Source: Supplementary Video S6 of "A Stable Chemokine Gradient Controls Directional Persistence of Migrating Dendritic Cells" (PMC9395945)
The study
The authors place mouse dendritic cells in a flow-based microfluidic chamber, expose them to precisely controlled soluble chemokine fields, and track the cells to study how they sense chemoattractants.

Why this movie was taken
It tests a changing environment. The direction of a soluble CCL19 gradient (50 nM source) is switched by 180 degrees, each switch taking under 10 s. Cells are LPS-matured bone marrow-derived dendritic cells (BM-DCs) from Lifeact-EGFP mice, on a fibronectin-coated 2D surface. Left panel: confocal view; green = Lifeact-EGFP (F-actin) in the cells; red, labelled CCL19, is 10 kDa Alexa Fluor 647 dextran, a stand-in showing the gradient. Gradients lie along the horizontal axis. Coloured dots and lines are manually tracked cells and their paths. Right panel: the same trajectories plotted from a common origin, axes in µm. Images were taken every 2 s; the movie probably shows only some of them. The printed clock (h:min:s) runs from 0 to 1:29:00; the caption says 85 min. No scale bar is seen in the left panel.

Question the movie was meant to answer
How, if at all, does the movement of the cells change when the gradient direction is switched?

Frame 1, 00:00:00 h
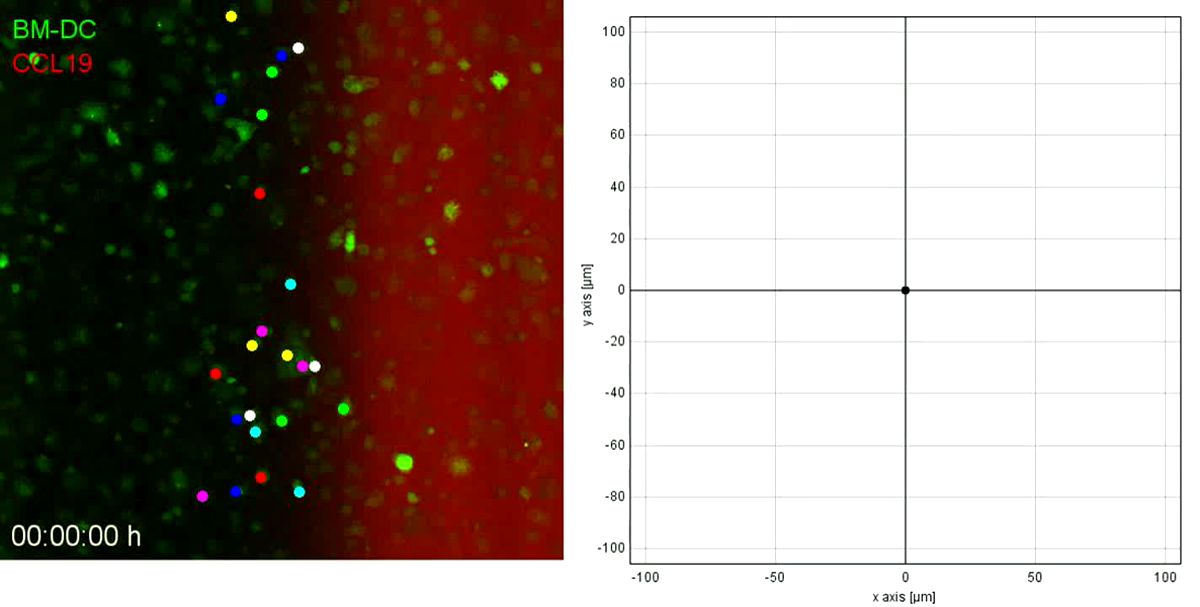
These are mature dendritic cells reading a chemokine boundary. LPS maturation is known to raise CCR7, the receptor that guides such cells to lymph nodes. CCR7 bound to CCL19 signals through Gi; stronger signalling on one side of the cell favours Rac-driven branched actin there, while RhoA and myosin II contract the opposite end. On fibronectin, integrins can turn this polarity into crawling. CCL19 also desensitises and internalises CCR7, so cells may adapt to a steady dose. Reversing the gradient within seconds asks whether a cell can discard an established front and build another, or turn the old one around, and how fast.

At the start, the dextran reports a steep transition between a chemokine-rich stream and nearly chemokine-free medium. Most of the roughly two dozen tracked cells sit in the low foot of that transition or just outside it. Cells there probably have many unoccupied receptors, whereas cells deep in the rich stream see a nearly uniform dose with little directional information. Lifeact varies between cells, and many look compact, without a clear common front, though this resolution could hide thin protrusions. All tracks are still at the origin, so no directional response can be judged yet.

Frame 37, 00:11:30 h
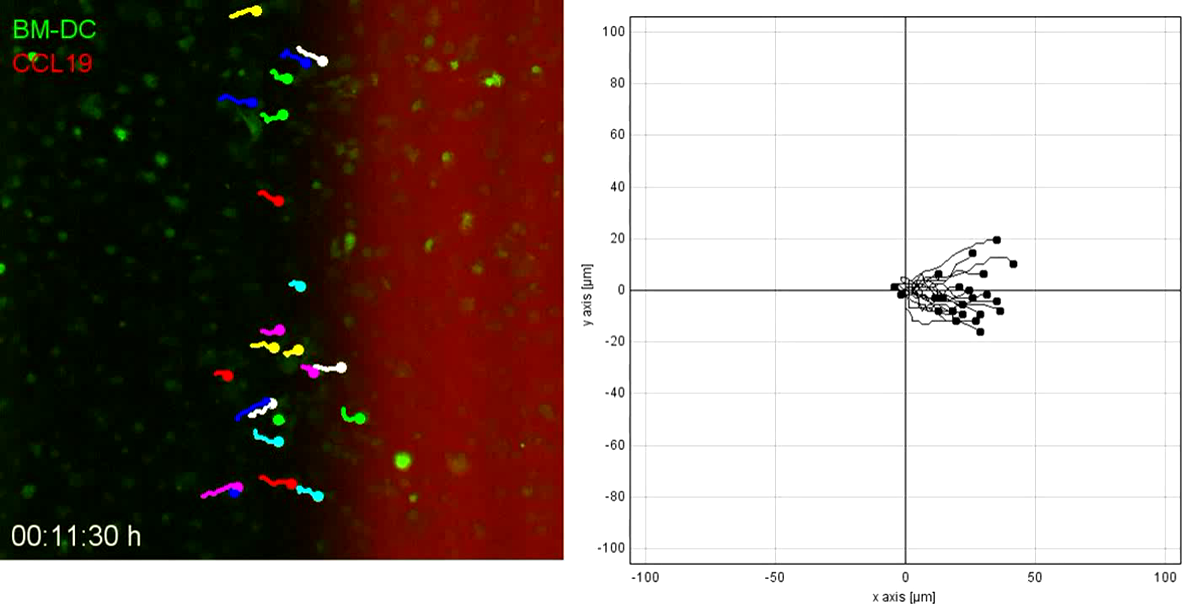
The dendritic cells have polarised up the CCL19 gradient and are now crawling toward the chemokine-rich stream. For roughly the first 4 to 5 minutes they mostly jitter, with scattered displacements mostly of about 10 µm or less and only a slight bias. The tracks then straighten into a fan, most ending about 10 to 40 µm up-gradient, and the faster cells cover roughly 4 to 6 µm per minute. This lag probably reflects the time needed for uneven CCR7 signalling to settle into one Rac-driven front and one contractile rear. The cue was also still settling: the dextran edge drew back from the cells by about 10 µm, and its faint foot by about 25 µm, over the first 2 to 3 minutes, so many cells briefly lost some of their dose. We also don't know how long the gradient was in place before the clock began.

After that the dextran boundary holds, so the run itself takes place in a stable field. The cells' differing speeds and their sideways spread in both directions argue against passive drift. A couple of cells remain near their origin, perhaps poorly adherent or less responsive to CCL19. This gives the up-gradient baseline against which a reversal can be judged.

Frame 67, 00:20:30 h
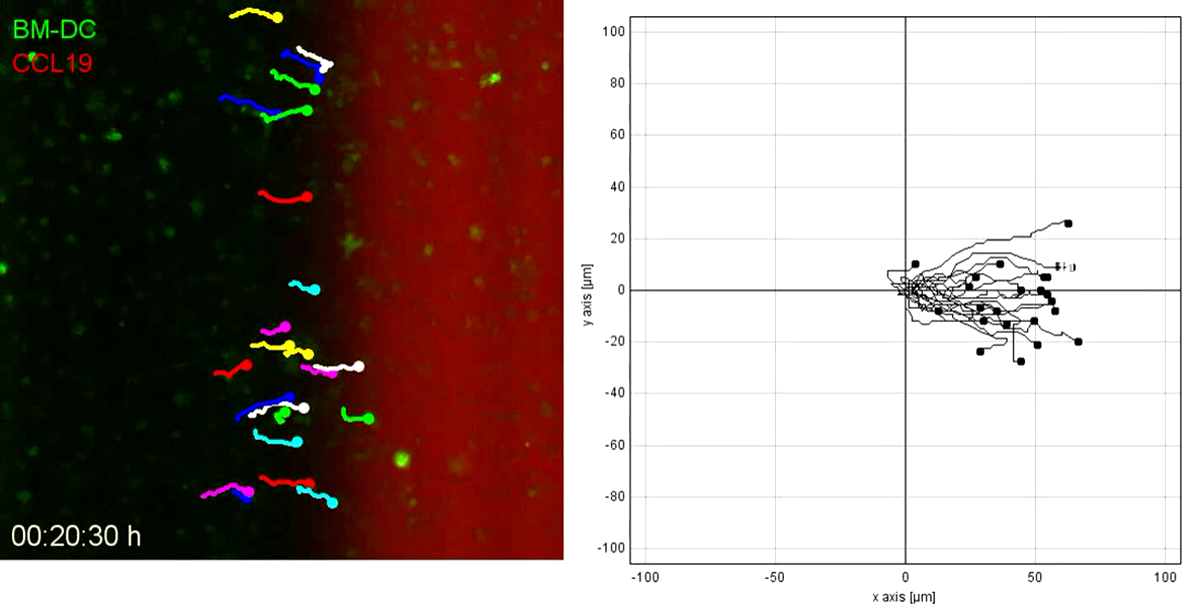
The dendritic cells keep climbing the CCL19 gradient, so their polarity has held for about 15 minutes after the initial lag. The dextran boundary has not reversed, making this still the baseline. Most tracks now end roughly 25 to 65 µm up-gradient, but the leading cells advance only about 2 to 3 µm per minute, slower than their earlier run. Receptor desensitisation, or a shallower relative CCL19 difference across each cell as it nears the rich stream, could explain this. A cell already at the stream's edge gains only about 10 µm, which fits but doesn't separate the two.

Steering remains flexible. Two neighbouring cells near the boundary leave the common course: one hooks partly back and the other turns sharply along the boundary, perhaps through contact or a local loss of directional signal. A laggard first drifts down-gradient, then turns and recrosses its starting line, while another begins advancing. Those late starts suggest delayed polarisation rather than the unresponsiveness I proposed earlier.

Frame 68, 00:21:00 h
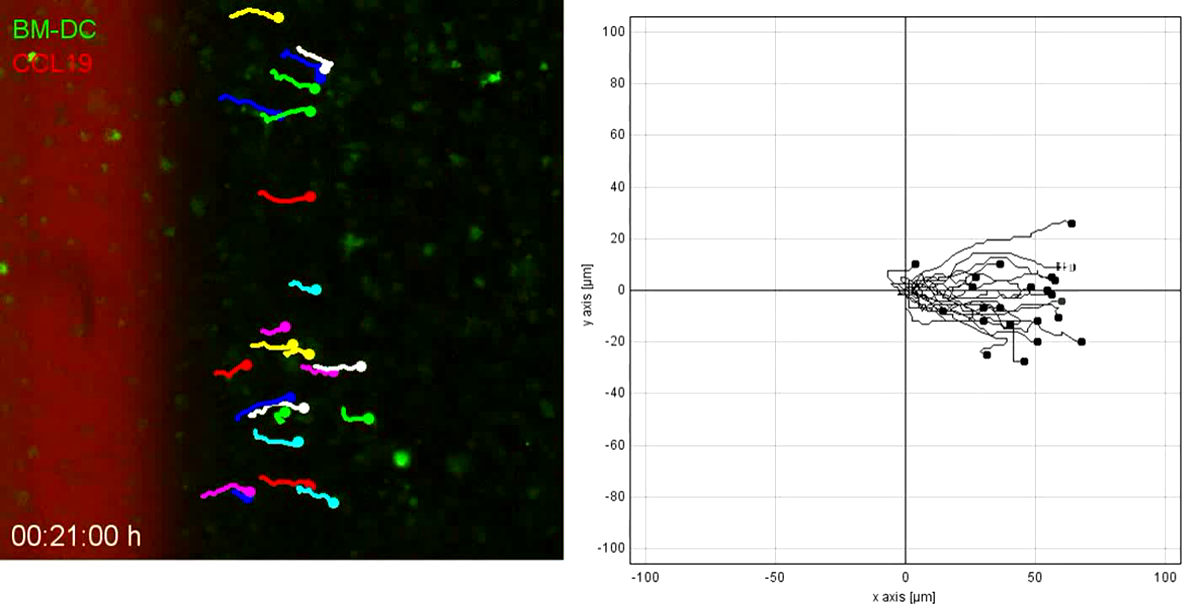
The chemokine field has now switched sides, but the dendritic cells have not. Between these frames the dextran-rich stream moves to the opposite side, placing the source behind the cells' established fronts. No tracked cell has turned back. Several tracks instead extend another 1 to 4 µm in the old direction, and others barely move. Some of that advance may predate the switch, and at this size tracking error matters, so it only hints at persistence. Existing Rac-driven fronts and myosin-rich rears probably outlast the cue briefly.

The cells also hold their places while the streams shift around them, supporting firm attachment and active crawling rather than drift.

The cue has changed in level as well as direction. The new stream has not yet reached the cells: even the tracked cell nearest to it lies about 50 µm beyond its faint foot, so every tracked cell has probably lost most of the old CCL19 without yet receiving a strong opposing gradient. Distance already travelled does not predict exposure. The cells started at different depths, and one of those that had climbed furthest, by more than 50 µm, is among the closest to the new source.

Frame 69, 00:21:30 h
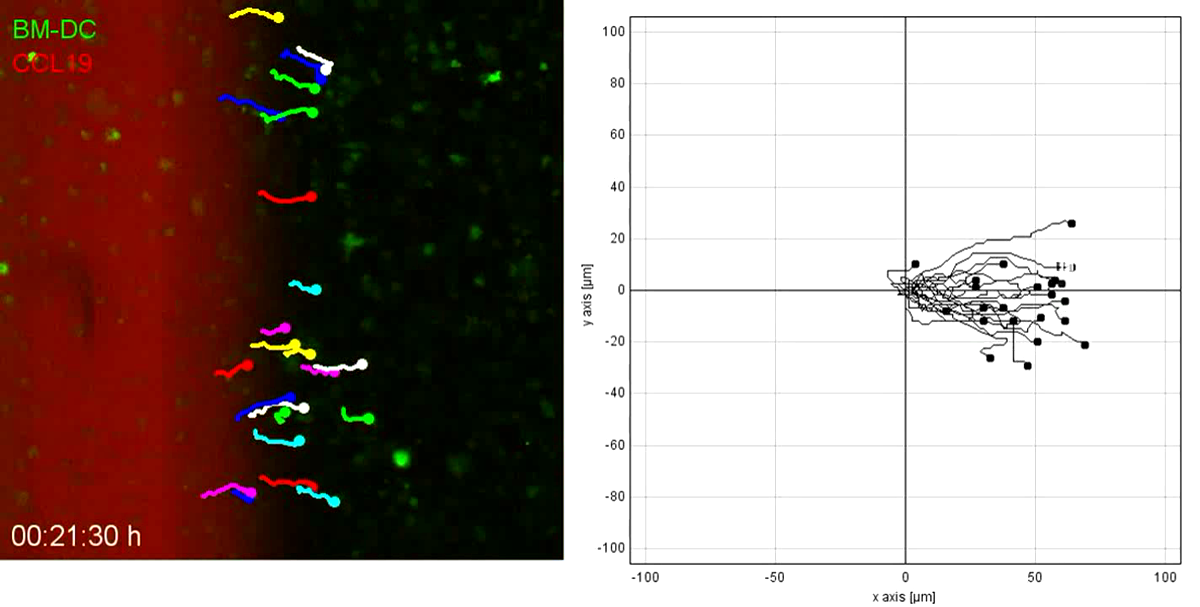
The dendritic cells are still carrying their old polarity, even though the new CCL19 front has now reached many of them from behind. The dextran boundary has advanced by roughly 90 µm in these 30 seconds, so the tracked cells nearest the stream now sit on its slope, while those farthest from it lie at or beyond its faint foot. For the nearer cells this is the first moment at which a real opposing gradient is present.

No track has clearly turned. Several extend another 1 to 3 µm in the original direction, close to their pre-switch pace, which strengthens the case for brief persistence. Self-reinforcing actin growth at the front and myosin contraction at the rear could sustain this without guidance. CCR7 signalling may already be shifting toward the former rear, but Lifeact at this resolution cannot show it. The cells nearest the stream now face the strongest test.

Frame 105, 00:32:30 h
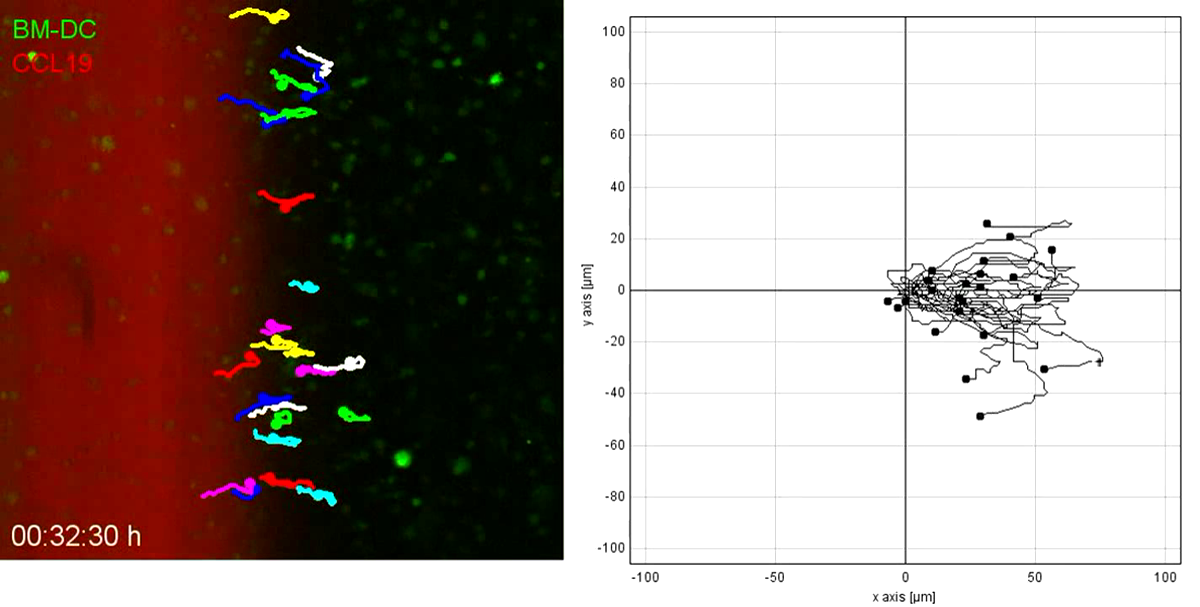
The dendritic cells have now reversed, so most have given up the old polarity and are crawling toward the relocated CCL19 source. The dextran boundary moves nearly 20 µm further toward them by 00:22:00 and then holds within about 10 µm, so they respond to an almost fixed cue. The response is graded rather than simultaneous. Average motion changes sign about two minutes after the switch, roughly half of the cells are stepping back by four to five minutes, and the return is broadly shared only by about six. Rebuilding front-rear polarity probably sets this delay. Returning cells reach roughly 3 to 6 µm per minute, and a few are back at or past their starting line, so CCR7 remains responsive despite prior exposure.

The routes differ: one cell keeps going the old way for about seven minutes while swinging through a wide arc, which suggests a steered front, as neutrophils often do (PMC8595366). Others double back tightly, by pivoting or by exchanging front and rear; centroid tracks cannot separate these.

Closeness to the source doesn't decide who turns first. Some far-advanced cells return early, whereas a cell close to the stream hooks back only near the end and another there has barely moved.

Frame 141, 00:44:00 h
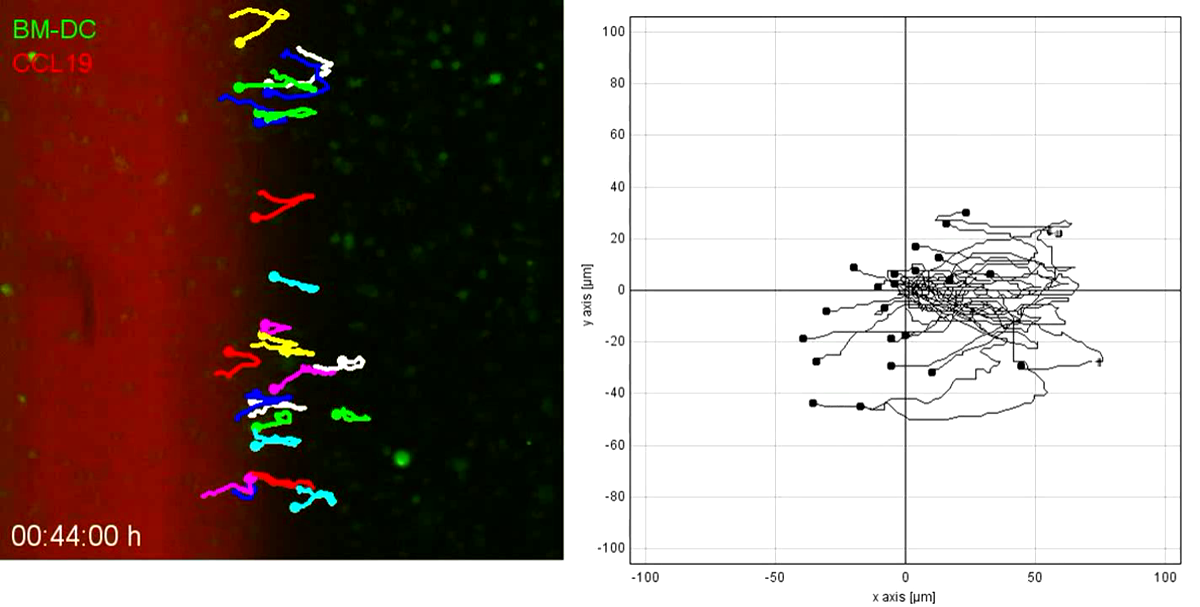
The dendritic cells have turned their reversal into a sustained run up the relocated CCL19 gradient. The dextran boundary stays nearly still, so rebuilt polarity is carrying them. Around half of the tracks now end beyond their starting line, up to about 40 µm on the other side, which shows that the cells follow the new cue rather than simply undoing their old displacement. The faster ones hold about 4 to 5 µm per minute, and one sprints at roughly 10 near the end, so any CCR7 desensitisation hasn't blocked a second directed run.

The cells don't all keep pace. The two lying farthest from the stream remain slow or nearly stalled, probably because little CCL19 reaches them. Distance cannot be the whole explanation, because a cell sitting at the stream's edge, with plenty of dextran around it, is stalled too; there the receptors may be near saturation, or that cell may simply be less motile. Another cell returns steadily, then after about 00:40:00 turns and moves some 12 µm down-gradient before pausing, so the new front can still be lost, perhaps through noisy signalling or contact. One far track seems to end, which needn't mean the cell stopped.

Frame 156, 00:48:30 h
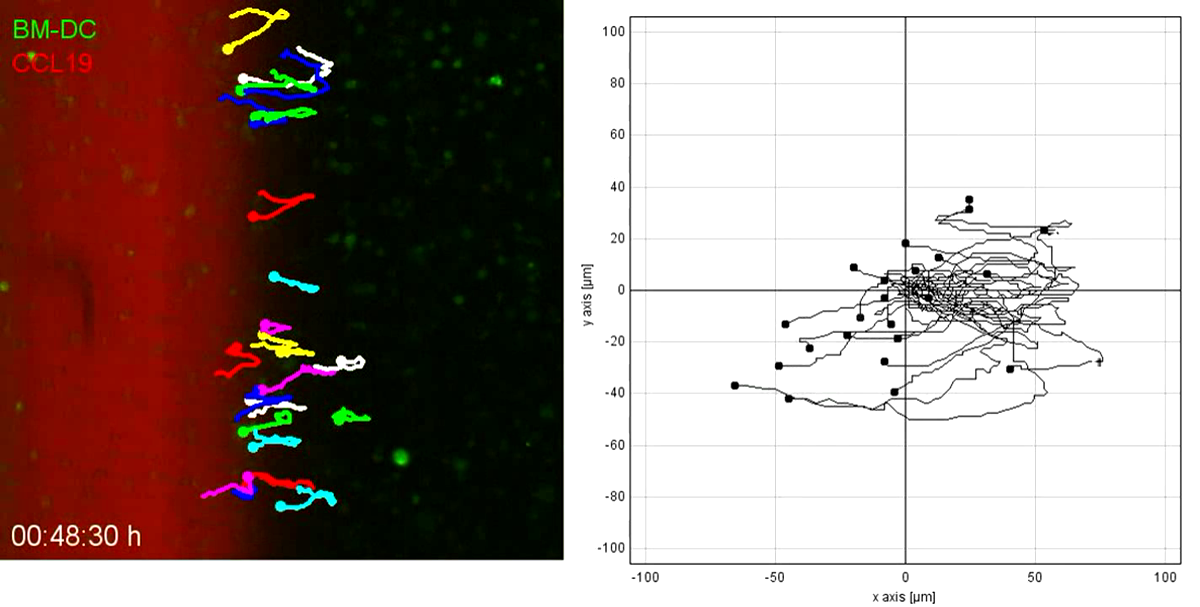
The dendritic cells still hold their rebuilt polarity, but their shared run is breaking into individual behaviours. Two leaders keep a firm front and each gain about 30 µm in 4.5 minutes, around 6 to 7 µm per minute, with one now about 65 µm beyond its start. Several others add roughly 15 µm, while a few barely move.

The dextran boundary hardly shifts, so the spread probably reflects differences between cells and their local CCL19 dose. The cell nearest the stream stops climbing and hooks sideways and slightly back. CCR7 saturation or desensitisation could blunt its directional signal, though contact or chance turning would look similar.

The turning cell noted earlier has stalled, but a second cell, with a similar path until then, now does the same thing. It climbs until about 00:46:00, then turns and runs roughly 12 µm down-gradient, ending with a sideways step. Two cells have therefore abandoned a correct heading while the gradient still pointed the old way, so loss of direction doesn't require a switch. Meanwhile, two other lagging cells creep about 5 µm up-gradient, suggesting a weak or delayed response rather than none.

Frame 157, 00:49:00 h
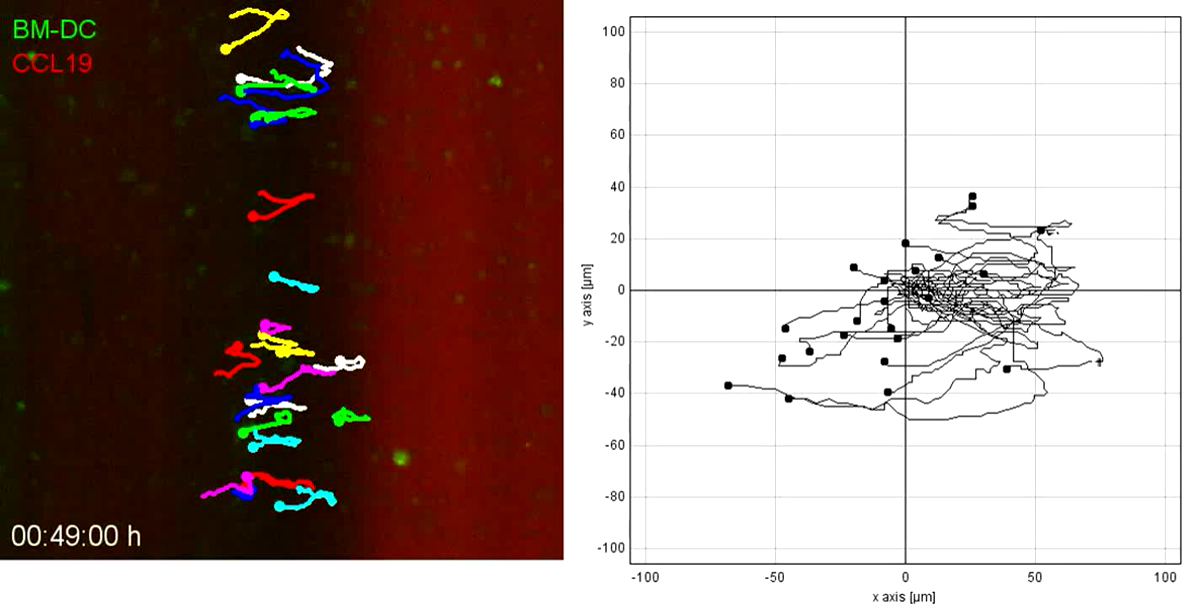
The CCL19 field has flipped a second time, and the dendritic cells again carry on with the polarity they had. The dextran-rich stream is now back on its original side, behind most rebuilt fronts. The leading cell still gains about 3 µm in the old direction, matching its earlier 6 µm per minute, and several others add about 1 µm. That repeats the persistence seen after the first switch, probably because existing actin fronts and contractile rears briefly outlast the cue. Faint dextran seems to linger on the former side, so some old signal may remain too.

The dose order has inverted: the far-lying, slow cells are now closest to the source, while the leaders are farthest away. One advanced cell shifts sideways and about 2 µm back, and two others edge toward the new source, but with at least one turn already under way before the switch, these small steps cannot yet count as responses.

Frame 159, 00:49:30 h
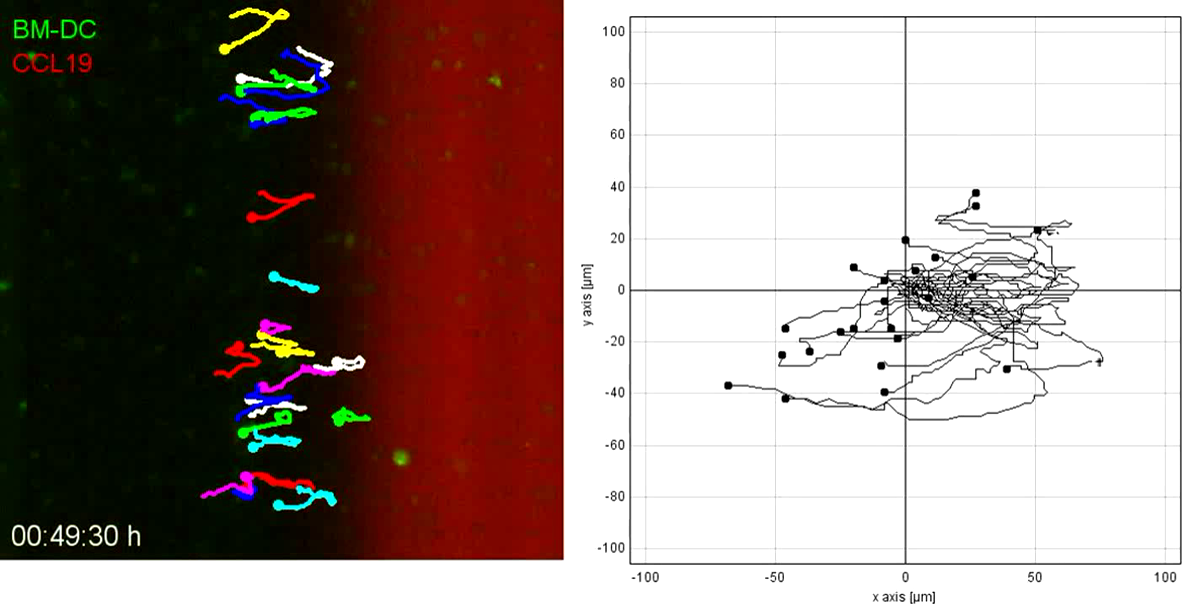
The dendritic cells still have not reversed, though they have now lost what remained of the old cue. The faint dextran that lingered on the former source side has cleared, and the stream behind them has brightened with only a slight shift of its edge. Most advanced cells therefore sit in dextran-poor medium, with little CCL19 to hold the old front or to build a strong new one.

One cell lying closer to the new source gains about 4 µm in the old direction, so even a favourable position does not yet override established polarity. Most others shift by 1 to 3 µm or less, close to tracking error. The leading cell, which had been running at about 6 µm per minute, barely moves. It may be losing drive to its actin front as CCR7 signalling falls, but a 30-second pause could equally be ordinary stop-and-go crawling.

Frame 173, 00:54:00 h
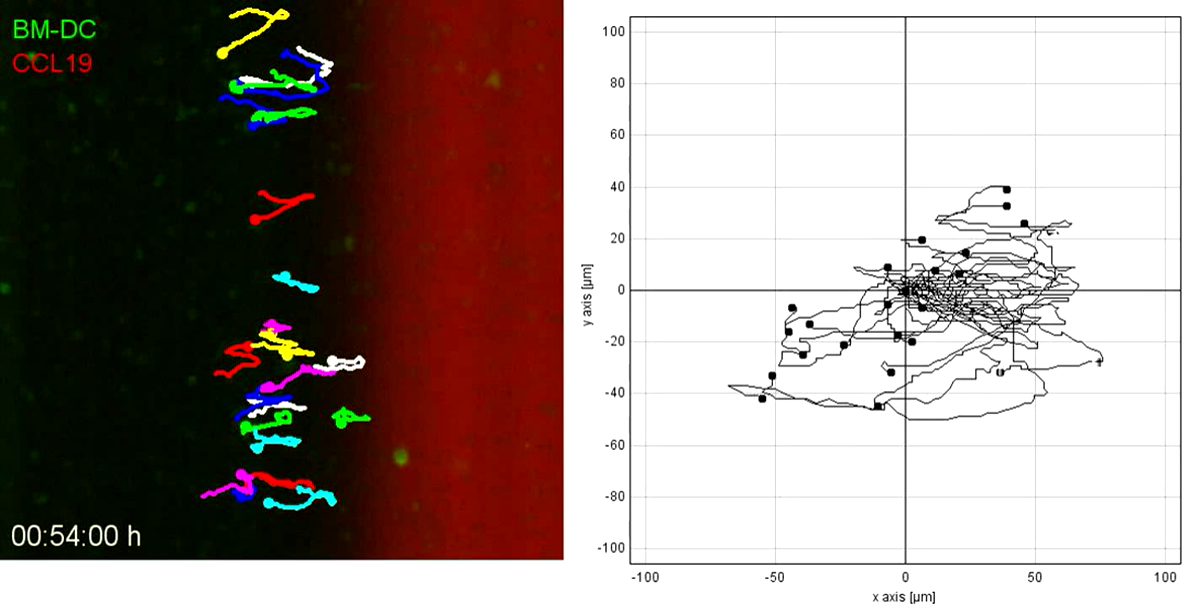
The dendritic cells have begun their second reversal, but not together: nearly half have rebuilt polarity toward the new CCL19 source while others still run on their old fronts. Average motion swings toward the source about two minutes after the switch, and from about 00:52:30 cells moving that way clearly outnumber the rest, with several gaining 7 to 13 µm by 00:54:00. The cell that had advanced furthest backs up roughly 13 µm, so its earlier pause looks more like the start of reversal than ordinary stop-and-go. Two neighbours that had already turned before the switch also gain about 12 µm, needing no repolarisation.

The rest hold out. A second leader gains nearly 10 µm the old way until about 00:52:00, then bends sideways and back, and another advances about 12 µm in the old direction throughout, about five minutes after the switch. How firmly each cell's front and rear were established probably matters: in neutrophil-like cells a strongly polarised, myosin II-rich rear resists new receptor input (PMC8595366).

The field itself is a little less favourable. The dextran edge draws back about 10 µm from the cells, now lying some 20 µm farther away than in the first run, so many cells probably receive less CCL19 and a weaker directional signal. One of the slower cells drifts about 5 µm away from the source.

